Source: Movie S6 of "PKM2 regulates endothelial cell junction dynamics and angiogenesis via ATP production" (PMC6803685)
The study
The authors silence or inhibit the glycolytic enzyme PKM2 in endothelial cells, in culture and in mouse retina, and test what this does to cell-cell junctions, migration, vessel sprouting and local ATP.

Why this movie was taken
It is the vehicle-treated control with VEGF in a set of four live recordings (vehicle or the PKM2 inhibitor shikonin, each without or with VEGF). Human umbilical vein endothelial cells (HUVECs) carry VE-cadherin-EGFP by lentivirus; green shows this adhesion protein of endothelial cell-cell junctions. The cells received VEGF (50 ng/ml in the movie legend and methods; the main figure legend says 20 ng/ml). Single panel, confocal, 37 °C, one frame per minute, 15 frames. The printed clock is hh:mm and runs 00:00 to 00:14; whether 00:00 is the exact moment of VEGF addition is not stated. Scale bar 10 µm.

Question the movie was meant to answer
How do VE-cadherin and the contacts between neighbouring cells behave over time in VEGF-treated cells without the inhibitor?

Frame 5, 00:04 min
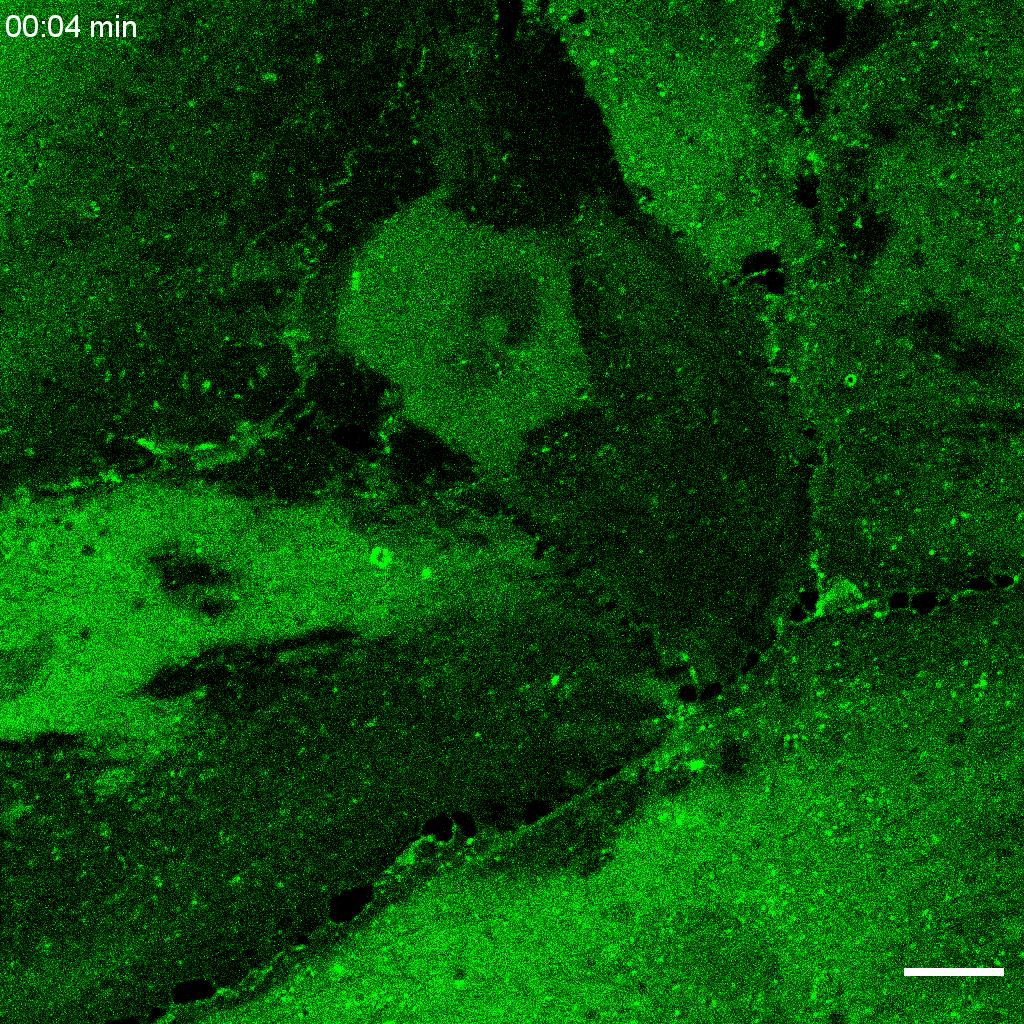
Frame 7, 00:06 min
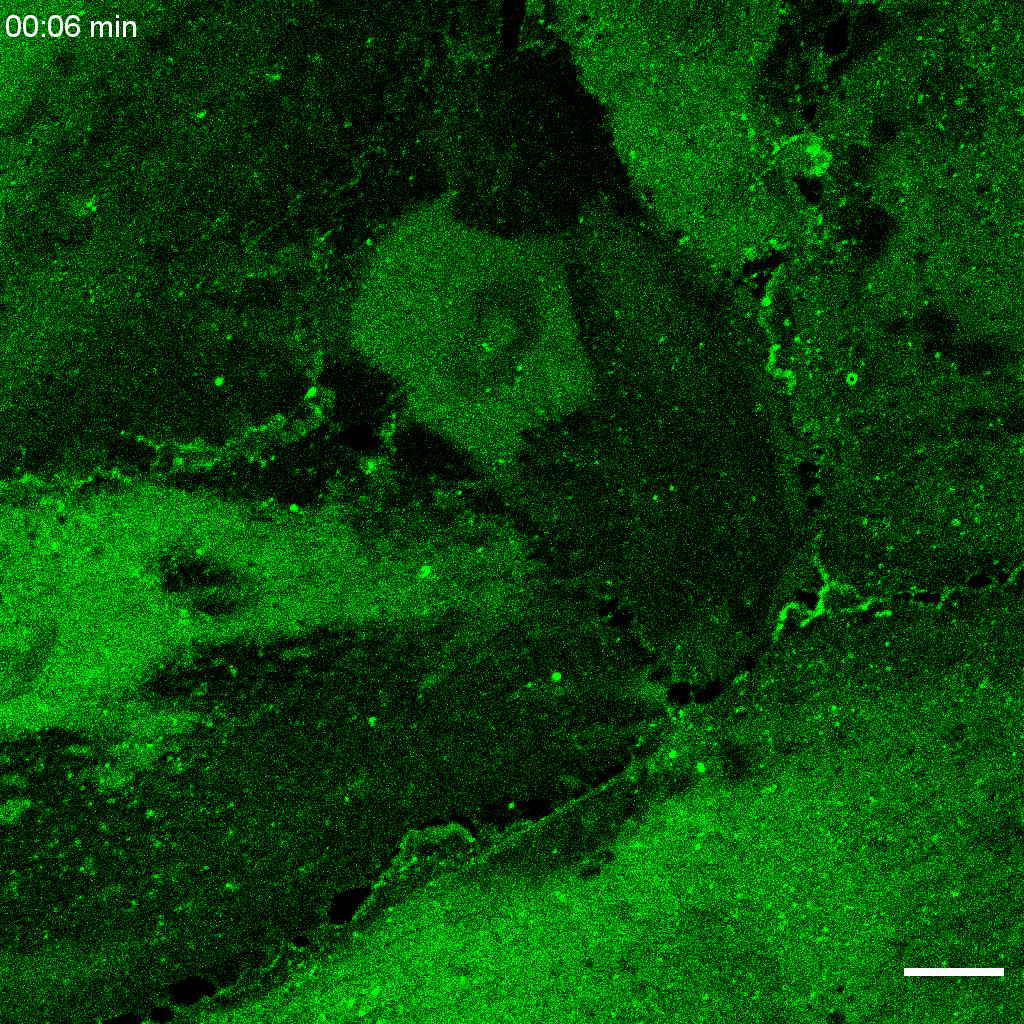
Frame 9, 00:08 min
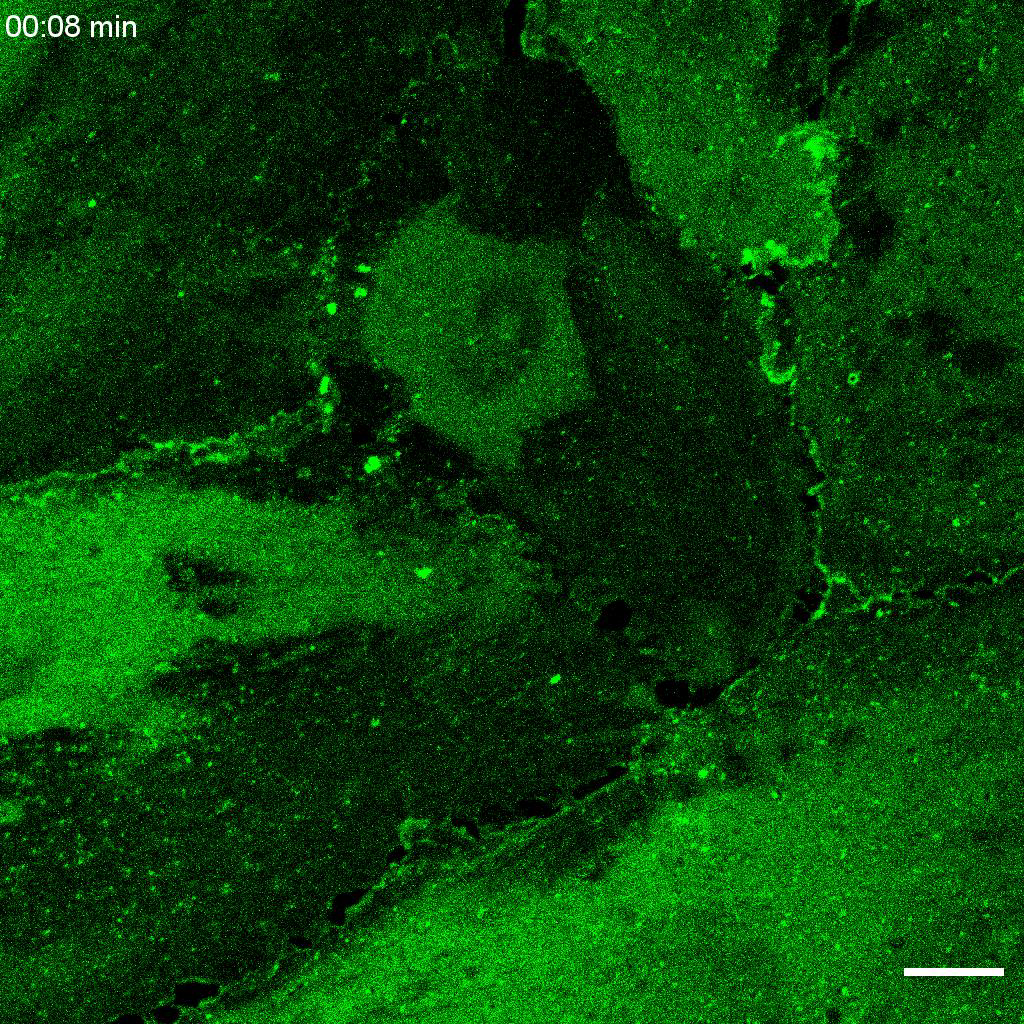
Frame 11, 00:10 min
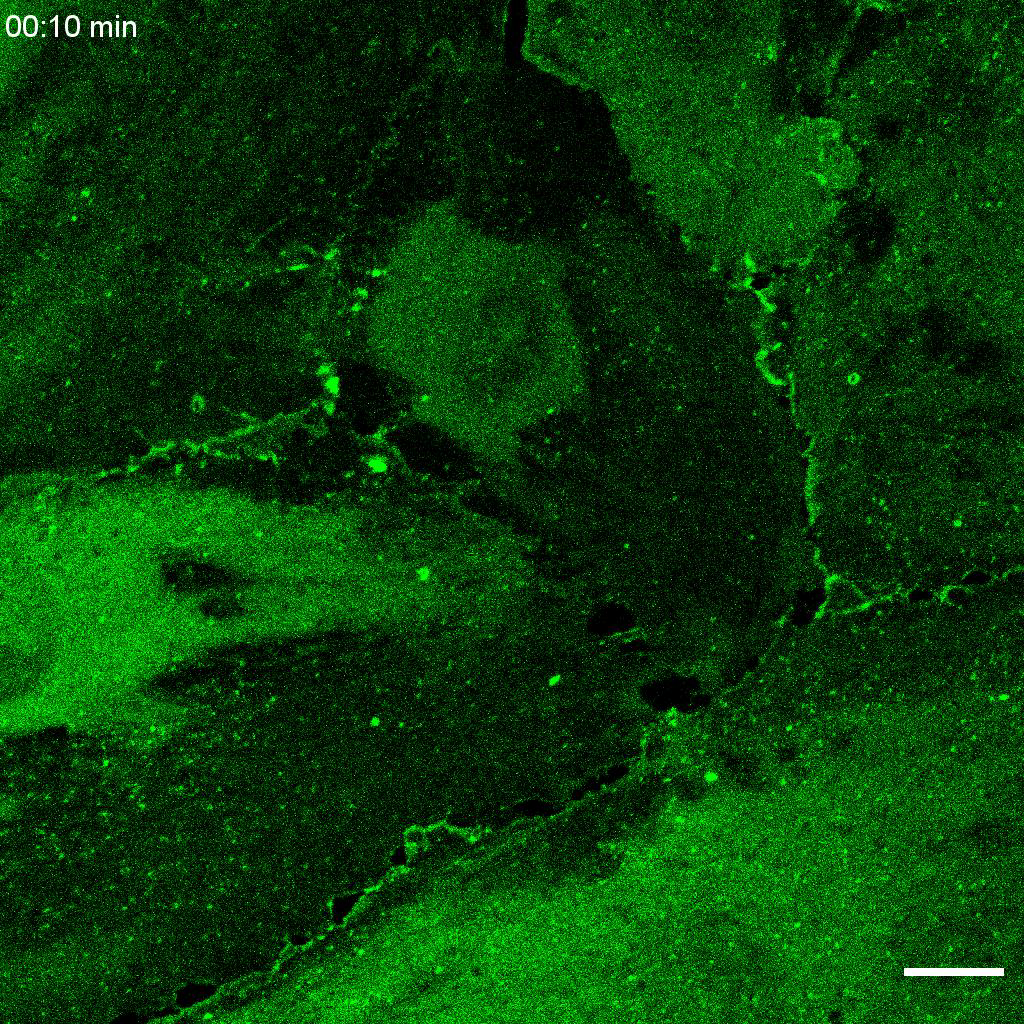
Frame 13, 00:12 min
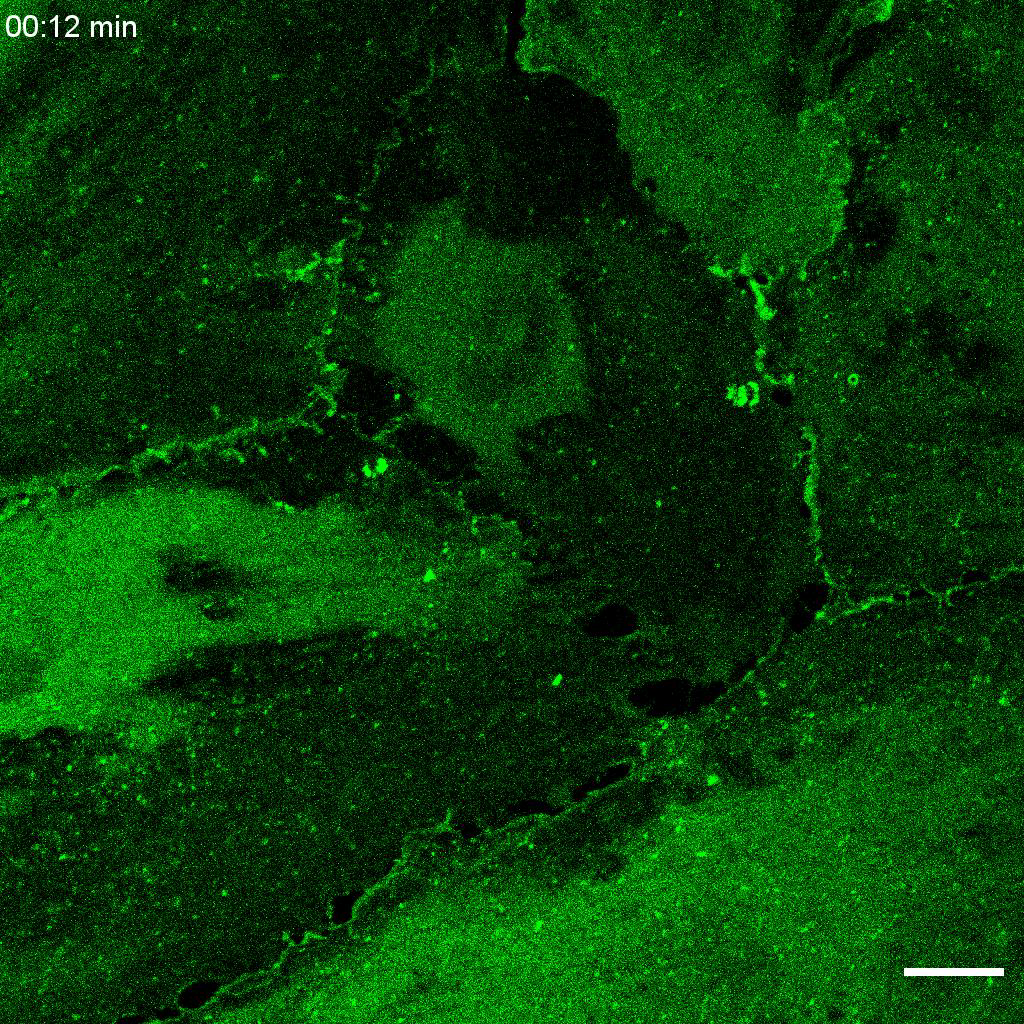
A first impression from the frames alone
The three lasting openings all border one low-signal cell, so the unit that loosens may be a cell rather than a contact. Seen: the upper central gap, the lower central gap and the right-hand corner hole all lie on the lower perimeter of the same weakly labelled cell, and all grow in the second half of the movie. The gap beside the rounded body also lies next to this area. Holes on other borders open and reseal with less net growth. The notes treat contacts as independent, but shared membership of one cell suggests a common cause, such as that cell contracting, withdrawing its lower lamella or responding more strongly to VEGF. Inference: no second nucleus is visible in this cell, so the rounded body may be its thick nuclear region. The body's narrowing and the gaps could then be one contraction. Borders between weakly labelled cells may also simply show gaps more readily, and this is one cell in one field.

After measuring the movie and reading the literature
Gaps share one cell, but its neighbour retreats
Three of three listed holes in one field of blood-vessel cells touch the same dim cell, but at two of the three the edge that moves most belongs to the neighbouring cell, so the shared cell need not be the cause.

What could not be tested comes first: no membrane labels, no force or signalling reporter and no second measured field. Everything below is edge movement around one cell.

Three of three listed openings are real and touch the same dim cell. The lower central hole grows from nothing to 23 µm², the upper to 12 and the corner to 10, while holes on three borders away from that cell end no larger than they began. Correcting for bleaching leaves the growth in place.

Movie S5 shows the same field before VEGF (last frame of S5 against first of S6, r=0.85), as the Methods imply. There one VE-cadherin outline encloses the rounded body, with nucleus and nucleolus, and the dim lamella. The body is therefore very probably that cell's nuclear region, as the reader guessed.

A contraction of that cell does not follow. At two of three gaps the edge that moves most faces the lower-left cell: 7.3 and 4.4 µm (kymographs). At the end 99% of the upper and 72% of the lower hole lie in ground that cell held at the start. Some measurements go the other way. The far edge of the lower hole moves about 2 µm, partly because two holes merge; its upper edge recedes about 0.7 µm; and at the corner the dim cell withdraws 1.3 µm against 1.0 µm opposite. Who owns each edge is inferred once the junction line fades.

The body's narrowing is not started by VEGF: 0.58 µm/min before, 0.37 after. Its nucleus drifts right, as in slow movement. A small opening at the central meeting point existed before VEGF, although its large growth belongs to S6, and the corner was closed when S5 ended.

Sharing one cell is weak evidence. The cell holds about 55% of traced junction length, so three of three has a chance of about 0.17, or 0.30 if the central gaps are one event. The reader left out openings beside the rounded body, which also border this cell; they keep weak adhesion or partial contraction alive. But its right-hand border holds, and in S5 other borders also grew gaps for a time.

Figure 7C counts gaps per junction length, without owners. Vertex gaps in VE-cadherin-GFP HUVECs, and gaps from retraction closed by lamellipodia, are published. Only the question of clustering by cell remains, and this field cannot answer it. Withdrawal of the neighbour at an already weak contact is the better account here, at about 65%.

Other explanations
1. C CONTRACTS AS A UNIT (about 15%). For: the rounded body is very probably C's nuclear region (S5 shows nucleus, nucleolus and one VE-cadherin outline around body and lamella); body width 25.6 to 20.4 µm in S6; C withdraws at the corner (1.3 µm) and at its left. Against: C's edge is nearly still at the upper gap and moves less than LL's at the lower. Narrowing was already 30.4 to 25.8 µm in S5 frames 7-15, 0.58 µm/min before VEGF against 0.37 after. The nucleus moves 2.3 µm right and 1.1 µm down (match quality falls to 0.47), more like translocation. Focus and bleaching may add to the apparent narrowing. Force itself untested.

2. C HAS WEAKER JUNCTIONS, failing whoever pulls (about 12%). For: 3 of 3 listed gaps, plus those beside the body. Against: the C-right border holds (0-1.5 µm²). Adhesion strength untested.

3. VISIBILITY: dim thin lamellae show gaps more readily (contributor). For: S8 by eye (which shows folder other14 = S8). Against: other borders in this field show holes that close.

4. BLEACHING OR DRIFT (under 3%): rejected for the three gaps, checks.

5. LIGHT DAMAGE over about 30 min of imaging: not excluded, no unexposed control.

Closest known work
NEAREST, PMC6497229 (opened): VE-cadherin-GFP HUVEC monolayers open spontaneous gaps, preferentially at three-cell vertices. Same: cell type, label, vertex gaps. Differs: vertices and borders of one cell counted as unique, so clustering by cell was not tested.

PMC4320108 (opened): HUVEC lamellipodia protrude and withdraw; a gap at a three-cell junction opens with cell retraction and is closed by lamellipodia. Differs: thrombin, actin label.

PMC5738342 (opened): VE-cadherin-EGFP lentivirus; lamellipodia close small gaps; only some HUVECs have high VEGFR2 after VEGF. Differs: hours, elongation.

PMC4947187 and PMC9675837: search abstracts only; unbalanced pulling and contractility at junctions.

LEFT AS NEW: only the untested question whether gaps cluster on particular cells. Neighbour withdrawal itself is known.

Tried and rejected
- Body area by half-maximum jumps when the mask merges; replaced by width along a line. S5 frames 1-6 invalid there because the line hit the nucleus; frames 7-15 used.
- A second left-edge trace fails in late S6 frames but agrees in S5 (265 to 310 px, frames 7-15).
- First landmark script failed; redone. Jumps of the LL x bottom and right x bottom landmarks discarded.
- Clustering across fields: not done; S9/S10 gaps cannot be segmented and cells are cut by the frame.
- The automatic junction trace has a small hook at its lower end, so the 72% is approximate.
- Other borders in S5 did grow for a time (top-right 2.0 to 8.1, then 3.3; right x bottom 1.1 to 3.9 µm²), so gap growth is not special to C over the longer record.
- Cause by VEGF: not testable here.

